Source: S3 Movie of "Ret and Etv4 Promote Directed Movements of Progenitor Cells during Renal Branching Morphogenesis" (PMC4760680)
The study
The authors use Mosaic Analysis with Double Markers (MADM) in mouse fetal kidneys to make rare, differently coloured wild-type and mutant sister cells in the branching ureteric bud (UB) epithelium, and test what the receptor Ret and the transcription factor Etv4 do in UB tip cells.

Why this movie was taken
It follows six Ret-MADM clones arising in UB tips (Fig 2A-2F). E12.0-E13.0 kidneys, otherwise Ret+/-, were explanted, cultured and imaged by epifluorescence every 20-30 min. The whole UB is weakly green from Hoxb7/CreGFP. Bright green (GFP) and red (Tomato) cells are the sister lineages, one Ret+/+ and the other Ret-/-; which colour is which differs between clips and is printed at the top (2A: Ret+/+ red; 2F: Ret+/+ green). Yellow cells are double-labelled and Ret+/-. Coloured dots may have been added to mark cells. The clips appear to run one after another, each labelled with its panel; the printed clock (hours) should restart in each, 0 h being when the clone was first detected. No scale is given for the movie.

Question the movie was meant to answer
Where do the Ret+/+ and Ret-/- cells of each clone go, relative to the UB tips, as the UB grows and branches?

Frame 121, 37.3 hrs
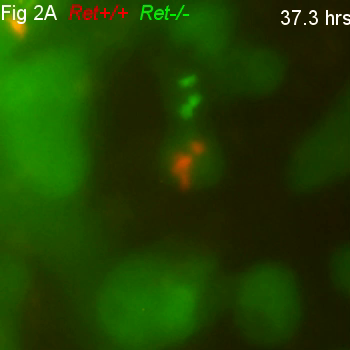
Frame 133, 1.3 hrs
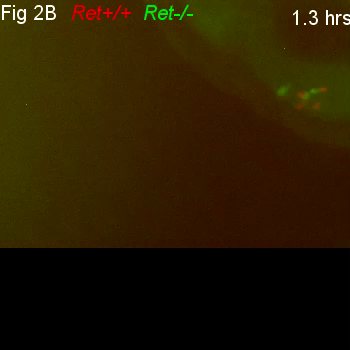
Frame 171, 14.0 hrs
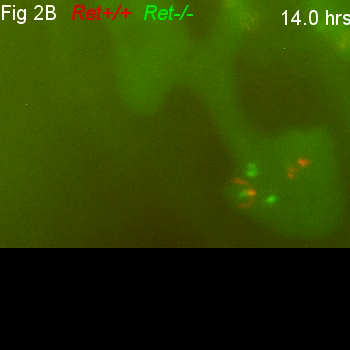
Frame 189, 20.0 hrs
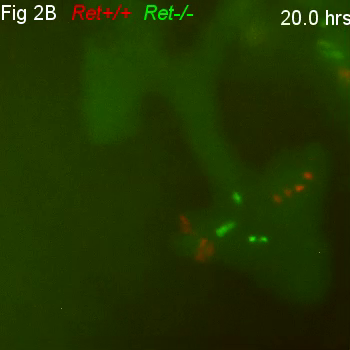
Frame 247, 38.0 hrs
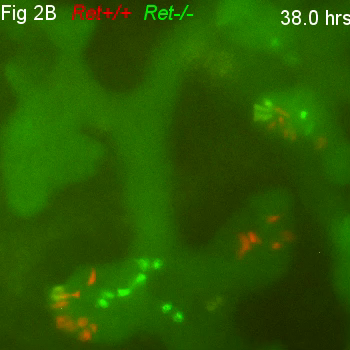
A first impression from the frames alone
A mutant enclosed by Ret+/+ cells in a forming bud ends up behind them within about 5 h. At 14 h one Ret-/- body lies inside an arc of Ret+/+ bodies in the bulge. By 17.3-18.7 h no mutant remains among them and the mutants lie on the trunk side. Tissue stretching alone should not reorder cells, so this is one of the movie's better cases for neighbour exchange or expulsion at the moment a bud forms. The timing hints that bud initiation, rather than tip residence in general, may trigger the sorting. The two genotypes may, however, lie on opposite epithelial walls in projection.

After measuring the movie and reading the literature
Normal kidney cells overtake a Ret-lacking relative
In one group of labelled cells in a cultured mouse kidney, cells with normal Ret pass one Ret-lacking relative as a new bud bulges out, so it goes from front to rear in about two hours, which is a step the original authors already marked with arrows and described.

Two tests the strong claim needs could not be run: optical sections to show that the cells share one wall, and bulge onset aligned across many clones. What follows is order in a flat projection, for one mutant of four in one clone.

In the clone of Fig 2B, a side of the ampulla bulges into a new bud. One Ret-/- cell sits at its front with Ret+/+ cells cupped behind it. Measured along outgrowth, it leads their mean position by about 11 px at 11.3 h and 7 px at 13.3 h, is level at 14.0 h, and trails by 10 px at 14.7 h and 18 px at 17.3 h. It goes from ahead of three of three to ahead of none on every axis tried. The first reader's event is real, but the mutant is overtaken from the front rather than released from an enclosure, and it takes about two hours.

Several results limit this. The field and exposure change between 14.0 and 14.7 h, as the overtaking completes, though lead is lost before and after that break too. The upper pair of mutants reverses on one axis only, and the inner mutant trails nearly throughout, so I did not confirm the authors' earlier pass at 6.7-10 h. The red bodies go from two to three at about 11-12.7 h, so dispersal at a red cell's division may have helped. The mutant itself does not divide in the window. It stays in the epithelium, so expulsion is not shown.

Is bud initiation the trigger? One clone fits. Clone 2A separates along an extending tip without a side bud there, and in 2F a wild-type cell passes a mutant at the centre of a T. Wild-type sisters also reverse order, so one swap is not evidence for Ret. That evidence is the authors' counts: 30 of 60 cultured clones with Ret+/+ leading against 9, and 87 of 114 against 4 in vivo, with no bias in wild-type controls.

The paper reports this very event. S4B Fig marks the same mutant with a yellow arrow, and its legend says that three Ret+/+ cells move towards the site of tip outgrowth, passing it between 12 and 14.3 h. The Discussion and Fig 7 make such movement the central model. The nearest other paper opened finds YAP-overexpressing cells excluded from tips. Only a position-time trace is added here, so interest is low.

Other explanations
1. Different walls or heights in projection, with bulging or a tilt change sliding them: not excluded, no z; M overlaps red at 169-171. The loss of lead before the break argues against a pure refocus effect. About 20%.
2. Mitosis-associated dispersal: M is a single body throughout 163-177, so M's fall is not its own division. A red division around 11-12.7 h is likely and could have placed a red daughter; dispersal may contribute. Only every second frame was decoded. About 30% for some contribution; this is compatible with the main reading.
3. Tissue stretching without exchange: should not reverse order in one sheet (inference), so it needs rival 1.
4. Wrong match of M across the break: under 5%; the authors make the same match.
5. Genotype-independent mixing: a wild-type pair reverses order in Fig 6H, so this event alone says nothing about Ret.
6. Bud initiation as the specific trigger: fits 1 clone (2B). 2A separates along an extending tip with no side bud there, and in 2F a wild-type cell passes a mutant at the centre of a T. Not tested across the 60 clones.

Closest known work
PMC4760680 (opened): nearest, the source paper itself: same cell, interval and explanation. Left as new: only a position-time trace. PMC4974664 (opened): YAP-overexpressing cells lose RET signalling and are largely excluded from ureteric bud tips in fixed mosaic kidneys; same kind of outcome, different gene, no live order change. PMC12710801 (not opened, abstract opening only): 3D live imaging of cell rearrangement in ureteric bud branching, alpha-parvin. Nephric duct chimeras with Ret-driven competition are cited in the source paper, not opened.

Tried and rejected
My first draft said two passes occur at this bulge and that the pass was purely interphase. Both are withdrawn as my findings: the earlier pass was not seen in positions, and a red division probably falls in the window. Cross-correlation gave (0.25, -9) px across the break against 2-5 px for neighbours, used only as a sign of the break. Body area as a focus proxy varied from 33 to 120 px with merging bodies, so focus change is unmeasured. A bud-edge distance was set up but not completed. Fig 4B rejected as a repeat. Searches for later tests of initiation as trigger found none on point.

